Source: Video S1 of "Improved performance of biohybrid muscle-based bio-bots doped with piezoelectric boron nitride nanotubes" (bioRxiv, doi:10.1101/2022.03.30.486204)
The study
The authors build small bio-bots from a ring of engineered skeletal muscle (C2C12 mouse myoblasts in a Matrigel/fibrin hydrogel) placed around a 3D-printed PEGDA hydrogel skeleton, which has two legs, one longer, joined by a thin bridge. They test what adding piezoelectric boron nitride nanotubes (BNNTs, 5 µg/mL) to the muscle hydrogel does to force and motion, compared with controls without BNNTs.

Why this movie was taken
It is the BNNT-loaded bio-bot under electric pulse stimulation at 4 Hz; companion videos show 2 Hz and control bio-bots. Bright-field, upright microscope, in warm DMEM, with biphasic pulses from two platinum rods; motion tests were done at day 6 of differentiation. Single panel, no fluorescent marker. Overlays are drawn by tracking software: the blue box is the tracked region, set on a corner of the skeleton; the coloured line is the path of its centre, with colour indicating time. Printed clock 0.40 to 20.00 s, 99 frames, about 0.2 s apart. Scale bar 2 mm.

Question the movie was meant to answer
How does the bio-bot behave during stimulation; does its position or orientation change, and if so, in what direction, how fast and how steadily?

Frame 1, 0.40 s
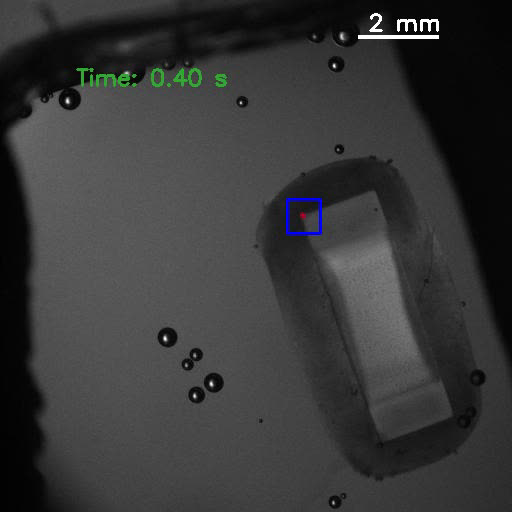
This bio-bot is a living muscle ring wrapped around a soft PEGDA skeleton. The ring began as C2C12 myoblasts in a Matrigel/fibrin gel. By about day 6 of differentiation many should have fused into multinucleated myotubes, although single cells cannot be resolved here. The dense tissue blocks light and so forms the dark band, roughly 1 mm wide, around the paler skeleton, which is about 6 mm long with a leg at each end of the bridge.

Each electric pulse should depolarise the myotubes, release calcium from the sarcoplasmic reticulum and drive actomyosin shortening. The ring then pulls the legs together, and the bridge bends and springs back between twitches. Because the legs differ in length, the two feet should grip and slip unequally, which could turn a symmetric twitch into net travel. The 4 Hz train tests whether BNNT-loaded muscle can do this, and how steadily.

At 0.40 s the ring is continuous around both legs, with a crease in one long side that may make its pull uneven. The tracked corner has only a point for a path, so no displacement has accumulated yet. A single frame cannot show whether the muscle is contracting or relaxed, or which leg is longer.

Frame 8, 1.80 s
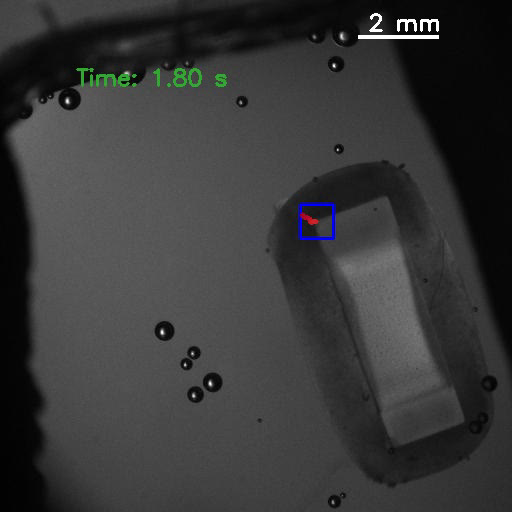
The bio-bot is already travelling, and its muscle is probably twitching with the pulses. The skeleton and ring have moved together by about 0.35 mm in 1.4 s, or about 0.25 mm/s, while most nearby bubbles barely moved. The path runs obliquely, about 45° to the long axis, toward the near side wall and the leg farther from the tracked corner.

The two legs draw together and part again, their spacing swinging by about 0.035 mm and reaching a minimum near 1.2 s. A 4 Hz twitch train seen at about 5 frames per second would appear as just such a slow, roughly once-per-second cycle, so this is probably the ring pulling the legs in at each pulse. Single twitches cannot be separated at this rate.

Progress is jerky, with more than half made in the first 0.4 s. The body also rocks, turning about 1° counter-clockwise by 1.4 s and then back, so no net turn remains. Unequal gripping by the two feet, or an uneven pull from the creased ring, could supply both the sideways motion and the rocking.

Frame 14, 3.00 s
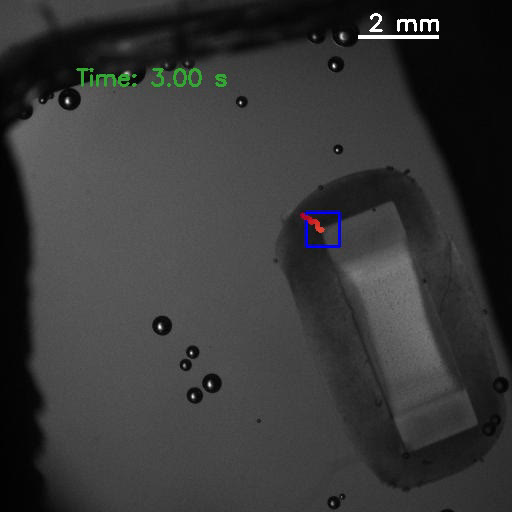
The bio-bot keeps travelling and now makes its first net turn. Both legs slide 0.2-0.25 mm lengthwise, but the far leg also swings about 0.27 mm toward the near wall against 0.1 mm for the tracked leg. The long axis has therefore rotated about 2° counter-clockwise. The tracked foot slides as far as the other along the axis, so it is not acting as a fixed pivot.

The turn is a rock with a net gain. The body swings about 2.5° counter-clockwise by 2.6 s, mostly through the far leg, then gives back about 0.6° by 3.0 s as the tracked leg slips sideways instead. The two feet thus seem to let go alternately. Uneven foot friction or uneven ring pull could supply the torque, and drag near the wall could contribute.

The tracked corner averages about 0.2 mm/s. Leg spacing again shrinks and recovers by about 0.035 mm, with no lasting shortening, as expected if the muscle relaxes between twitches. Most bubbles barely move, so bulk flow is unlikely to explain the travel. Any role of BNNTs cannot be judged without the control.

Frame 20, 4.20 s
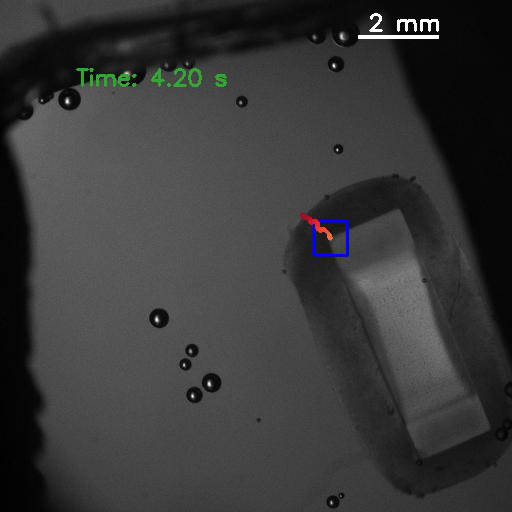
The bio-bot's motion is now mainly lengthwise, with the far leg leading, and it gains another 1.5° of turn. Both legs advance about 0.27 mm along the long axis, but the far leg also swings about 0.23 mm toward the near wall, against 0.1 mm for the tracked leg. The tracked corner averages about 0.25 mm/s, slightly faster than before.

The turn is again uneven. The body first rocks back slightly, by about 0.4° until 3.4 s, and most of the gain comes after 3.8 s. Both legs almost halt together at about 3.8 s, between two lengthwise slides. The whole body therefore seems to slow and slip as one unit, which a beat between 4 Hz twitches and the frame rate could produce as well as real gripping. Uneven friction or ring pull could supply the torque.

The ring moves with the skeleton past a stationary speck. Most free bubbles stay still, although one drifts about 0.2 mm the opposite way, perhaps in local flow. Leg spacing keeps pulsing by about 0.03 mm but does not shorten overall.

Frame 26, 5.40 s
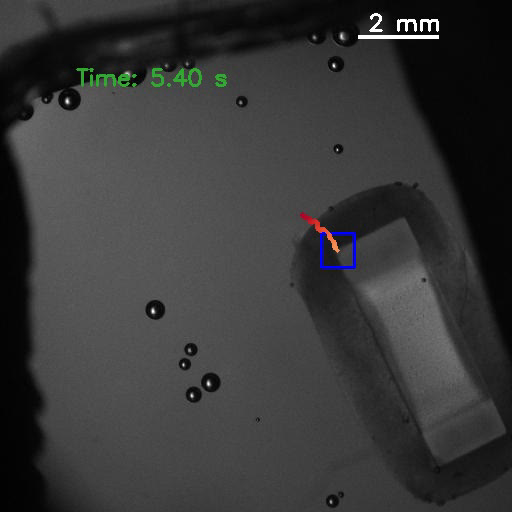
The bio-bot is now turning faster while still gliding lengthwise with the far leg leading. Both legs advance about 0.28 mm along the long axis, but the leading leg also swings roughly 0.33 mm toward the near wall while the tracked leg hardly moves sideways. This adds about 3° of rotation, roughly double the last interval. The tracked foot is thus acting as a sliding trailing end rather than a fixed pivot.

The tracked corner averages about 0.27 mm/s and never stalls, with only a mild surge after about 5.0 s. Twitches probably now produce more regular slips, with unequal friction at the two feet or uneven ring pull supplying the torque. These frames cannot separate those causes.

The ring moves rigidly with the skeleton and leg spacing is unchanged, so no sustained shortening appears. One bubble drifts 0.2 mm the opposite way while its neighbours barely move, so bulk flow remains an unlikely driver.

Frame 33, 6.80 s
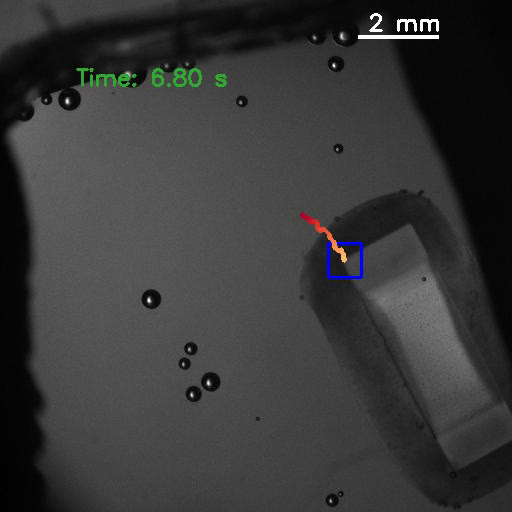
The bio-bot keeps sliding lengthwise, far leg leading, and is still turning, though slightly more slowly. Both legs advance about 0.3 mm along the long axis. The leading leg also swings about 0.3 mm toward the near wall while the tracked leg moves little sideways, adding roughly 2.5° of rotation. Its leading end now points further into the wall, so steric guidance along the wall is unlikely to cause the turn. Uneven foot friction, uneven ring pull or drag near the wall remain possible.

The tracked corner averages about 0.22 mm/s, and slip seems to pass between the feet. Until about 5.8 s lengthwise advance stops, with the far leg slipping back very slightly, while the tracked leg shifts sideways and the body rocks back by about 0.4°. From 6.0 s both legs slide lengthwise again, fastest near 6.2 s, and the turn resumes through the far leg. This weakens my suggestion that slips had become more regular.

Leg spacing still pulses by a few hundredths of a millimetre, with no sustained shortening. One bubble drifts about 0.28 mm the opposite way while its neighbours hardly move, perhaps in local flow.

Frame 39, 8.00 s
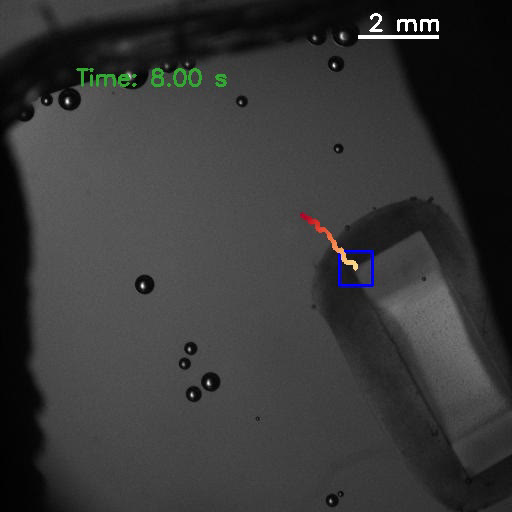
The bio-bot keeps travelling while its turn rocks forward, back and forward again. The body swings about 0.8° further counter-clockwise by 7.0 s, gives back about 0.6° by 7.4-7.6 s, then regains 1° by 8.0 s. The net gain is only about 1.2°, so the turn looks nearly paused if just the two end points are compared.

Both legs advance about 0.3 mm lengthwise, and the leading leg moves about 0.25 mm toward the near wall against 0.13 mm for the tracked leg. The tracked corner averages about 0.29 mm/s, among its fastest intervals. It creeps until about 7.2 s, steps partly sideways until 7.6 s, just as the body rocks back, then slides lengthwise. Probably the tracked foot slips sideways during the back-rock and the far foot during the forward swing. This rocking takes roughly 1.5 s per cycle, slower than the pulsing of the leg spacing, so alternating foot slip may be real.

The ring moves with the skeleton and shows no sustained shortening. One bubble drifts 0.3-0.4 mm the opposite way, so flow is not simply carrying the bot. The still bubbles are weaker evidence than I implied, because they may be stuck to a surface.

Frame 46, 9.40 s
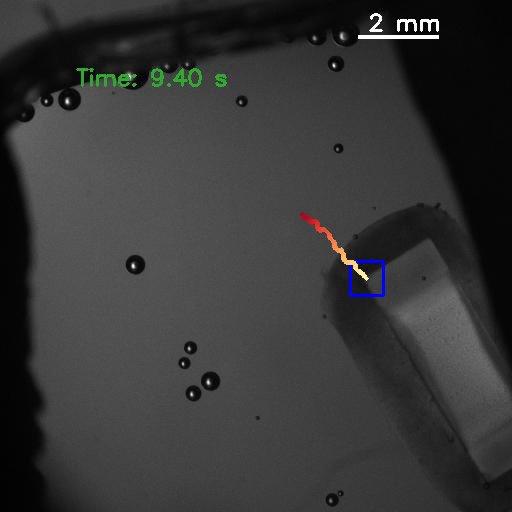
The bio-bot turns on in the same direction as it advances, adding about 2.3° with little rocking back. The tracked leg gains about 0.32 mm lengthwise and 0.1 mm toward the near wall, and the leading leg again swings further sideways. Much of the turn, about 1.3°, comes in the first 0.4 s, which argues against wall contact blocking it. Unequal slip at the two feet under repeated twitches, or uneven ring pull, probably supplies the torque.

The tracked corner averages about 0.25 mm/s, still jerkily. It glides until 8.4 s, almost stops by 8.6 s together with the leading leg, then speeds up to nearly 0.4 mm/s at about 9.2 s. Leg spacing still pulses slightly, with no sustained shortening, until the leading leg begins to leave view.

One bubble drifts about 0.5 mm the opposite way and keeps moving while the bot stalls. Its drift is therefore not locked to the bot's steps, and may reflect local flow or surface forces.

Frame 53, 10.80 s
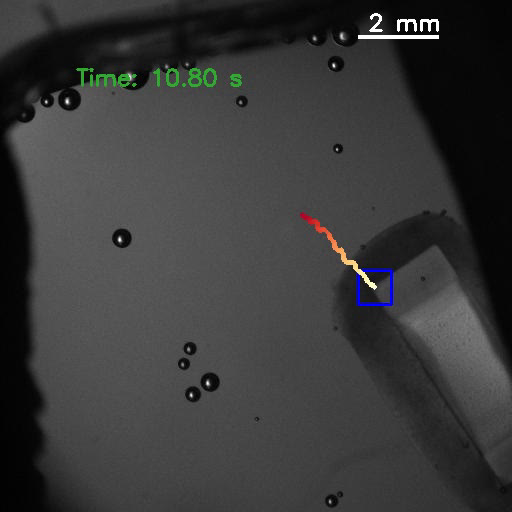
The bio-bot keeps sliding lengthwise with the far leg leading, and its progress is now smoother. The tracked leg gains about 0.32 mm along the long axis and less than 0.1 mm sideways, averaging about 0.23 mm/s, close to its usual pace. Its net path is now about 2.5 mm in 10.4 s, so propulsion has held near 0.24 mm/s overall.

The body no longer halts between steps, moving 0.04-0.055 mm between nearly every pair of frames. It also rotates another 2.5-3° counter-clockwise without rocking back. Steadier foot slip under each twitch would explain both, with unequal friction or ring pull still supplying the torque.

The drifting bubble covers about 0.7 mm, now faster than the bot, and has accelerated each interval. Capillary attraction toward the bubbles at the chamber edge may explain this better than the local flow I suggested.

The leading leg is partly leaving view, so leg spacing is harder to check, but no sustained shortening is evident.

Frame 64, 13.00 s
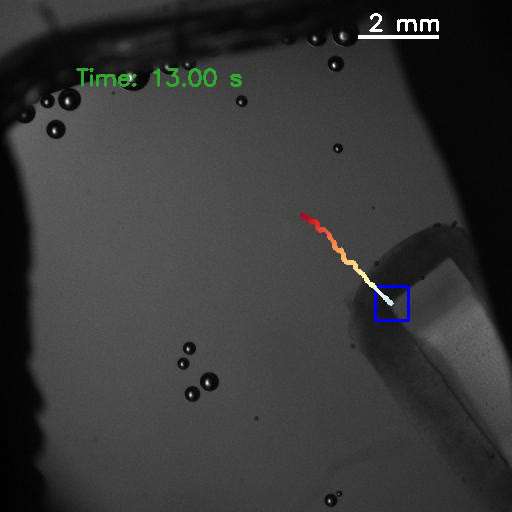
The bio-bot keeps gliding lengthwise and turning the same way with no sign of fatigue. The tracked leg moves about 0.55 mm along the long axis but only about 0.1 mm sideways, and the body rotates another 2.5-3°. Average speed is about 0.25 mm/s, bringing the net path to roughly 3.1 mm (0.25 mm/s overall). Specks on the ring turn with the skeleton and keep their spacing, so the muscle carries the frame as one body, although the far leg has left view and leg spacing cannot be checked.

Fast phases end near 11.2, 12.2 and 13.0 s, with slow phases between. This rhythm of roughly once per second is what 4 Hz twitches sampled every 0.2 s would produce, and it resembles the earlier pulsing of the leg spacing. The twitches may therefore be quite regular. The larger side-to-side rocking of the first several seconds has faded, perhaps because the feet now slip more evenly.

The loose bubble accelerates until it reaches those at the chamber edge, which supports capillary attraction over flow.

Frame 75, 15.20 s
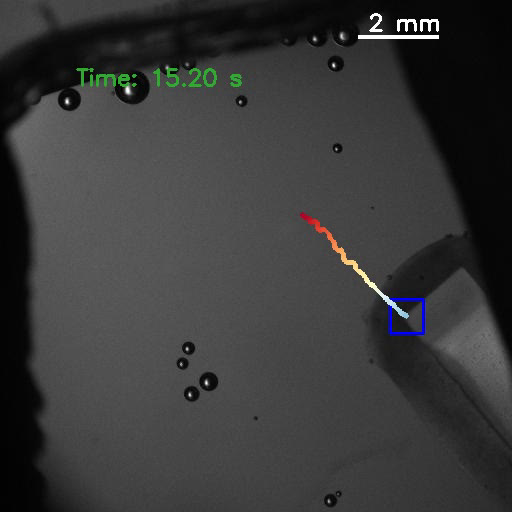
The bio-bot keeps advancing lengthwise and turning the same way. The tracked leg gains about 0.48 mm along the long axis and only 0.1 mm sideways. Both its short edge and the long inner edge of the ring rotate by about 3°, for a summed turn of roughly 20°. The average of 0.22 mm/s is slightly slower but within the earlier range, so the muscle shows no clear fatigue; the net path is about 3.6 mm (0.24 mm/s overall).

Fast phases end near 13.8 and 14.8 s, continuing the roughly 1 s beat. This supports regular 4 Hz twitching undersampled at 5 frames per second, riding on a steady drift, rather than real stalls.

The ring and skeleton now slide further beneath the dark border without stopping or deflecting. What I called the near wall therefore probably is not a barrier at the bot's level, leaving unequal foot slip or ring pull as the likelier source of torque.

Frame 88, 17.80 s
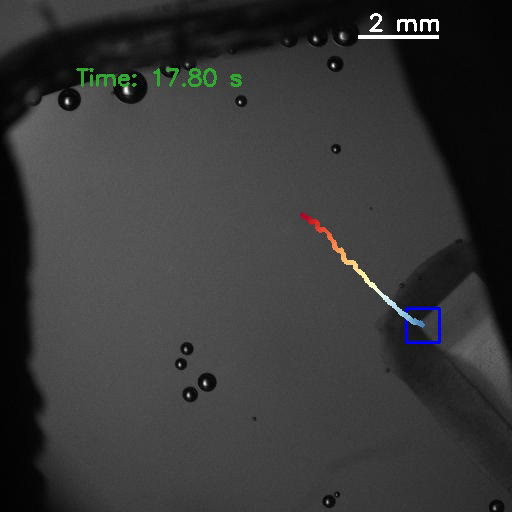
The bio-bot advances and turns in two spells separated by a marked lull. The tracked leg gains about 0.4 mm along the long axis and 0.1 mm sideways, averaging roughly 0.15-0.18 mm/s, the slowest interval so far, though the net path has reached about 4.0 mm (0.23 mm/s overall). A speck on the ring moves almost identically, so the slowing is not a tracking error.

The slowing is concentrated between about 16.2 and 17.4 s, when the corner makes only about 0.1 mm/s and shifts partly sideways, which bends the path. The turn stops in the same spell: it reaches nearly 22° by 16.0 s, slips back by about half a degree, then resumes to about 23.5° by 17.8 s as the advance also picks up. Ring specks hold their spacing throughout.

My earlier "no sign of fatigue" is now less secure. About 70 pulses have been delivered, and twitch force may be falling, but losing travel and turn together, then regaining both, could also come from a foot catching or from drag beneath the border. Brief pauses on either side still fit the undersampled 4 Hz beat.

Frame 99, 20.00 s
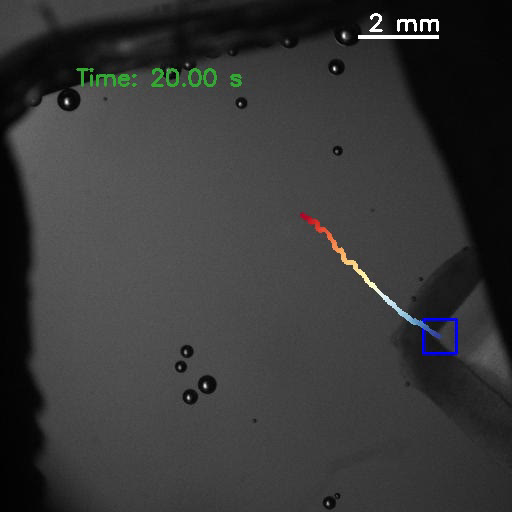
The bio-bot has regained its usual pace, so the earlier slowing was probably not simple muscle fatigue. The tracked corner gains nearly 0.5 mm, roughly 0.22 mm/s, almost all lengthwise. The body also makes its largest turn of any interval, about 5.5° in the same direction, seen both in the skeleton and in two specks that ride on the muscle and keep their spacing. A slowdown that reverses fits changing foot grip or drag better than steadily falling twitch force, although force itself is not measured.

The corner slows most at about 18.4 and 19.2 s. That spacing still fits the undersampled 4 Hz beat, so regular twitching remains the simplest reading. The loose bubbles jump by about 0.05 mm when a large bubble at the chamber edge bursts near 19.4 s, but the bot does not jump with them, so surface movement explains little of its travel.

Over 19.6 s and about 80 pulses, the bot has travelled about 4.4-4.5 mm net (0.23 mm/s), nearly three-quarters of its skeleton's length, while turning close to 29° counter-clockwise. Comparison with the controls is needed to judge the BNNTs' contribution.

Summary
The bio-bot's muscle ring, formed from fused C2C12 myoblasts, grips a two-legged PEGDA skeleton. At 4 Hz, each pulse should trigger calcium release and a twitch that bends the bridge. Unequal foot slip would then turn twitches into travel. Those molecular steps and the foot slip are known from other work or inferred.

The frames do show the legs pulsing. While both were visible, their spacing rose and fell by about 0.03 mm (0.6-0.8%), roughly once per second, with no lasting shortening. That is how 4 Hz twitches would look at about 5 frames per second, although single twitches were not resolved.

The bot was already moving by 1.80 s, with the leg farther from the tracked corner leading. It drifted obliquely at first, then mainly lengthwise while turning. The tracked corner covered about 1.85 mm by 8.00 s, 3.1 mm by 13.00 s and 4.4-4.5 mm by 20.00 s. For the first 9 s the body also rocked by about a degree, roughly every 1.5 s, then moved more smoothly. A slow spell from about 16.2 to 17.4 s stopped both travel and turn before they recovered.

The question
The bot changes both position and orientation, and the movie answers this clearly. The tracked corner moves lengthwise and sideways, leading with the far leg, by about 4.4-4.5 mm net in 19.6 s (0.23 mm/s). The body rotates counter-clockwise as viewed: about 10° by 8.00 s, 17° by 13.00 s and 29° by 20.00 s, with brief small reversals. Travel is sustained but uneven, averaging about 0.24 mm/s until 13.00 s and 0.2 mm/s afterwards. Steadiness within a second is only partly answered. In the companion movie of a control bot at 4 Hz, travel over the same time was only about a seventh of the leg spacing, against nearly one full leg spacing here, yet its legs pulsed at least as much. One bot of each kind cannot show that BNNTs cause the difference, and there is no unstimulated bot.

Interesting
1. The bot turns persistently one way, and early on the turn advances by rocking: the far leg swings, then the tracked leg slips. The creased side of the ring may pull differently, or the feet may rub unequally. I am confident of the turn and rocking, but unsure of their cause. Remounting the ring reversed on the same skeleton, then imaging both feet from the side, could separate these.

2. Mean speed falls by roughly 15-20% after 13 s, but mostly through the one slow spell, and pace then recovers. A foot catching, drag beneath the dark border or a passing fall in twitch force all remain possible. I am fairly sure of the spell, and doubt simple fatigue. Longer recordings in a wider dish, with leg deflection measured and rest periods included, would test this.

3. The leg spacing and later the advance pulse roughly once per second, the beat expected from undersampled 4 Hz twitches. In the companion 2 Hz movie, slow enough to sample directly, leg spacing pulses at about 2 Hz, so muscle in these bots probably follows the pulses. The slower early rocking does not fit this beat, so real grip and slip probably add to it. Imaging at 50 frames per second or more, synchronised to the pulses and ideally with a calcium reporter, would show whether each pulse yields one twitch.

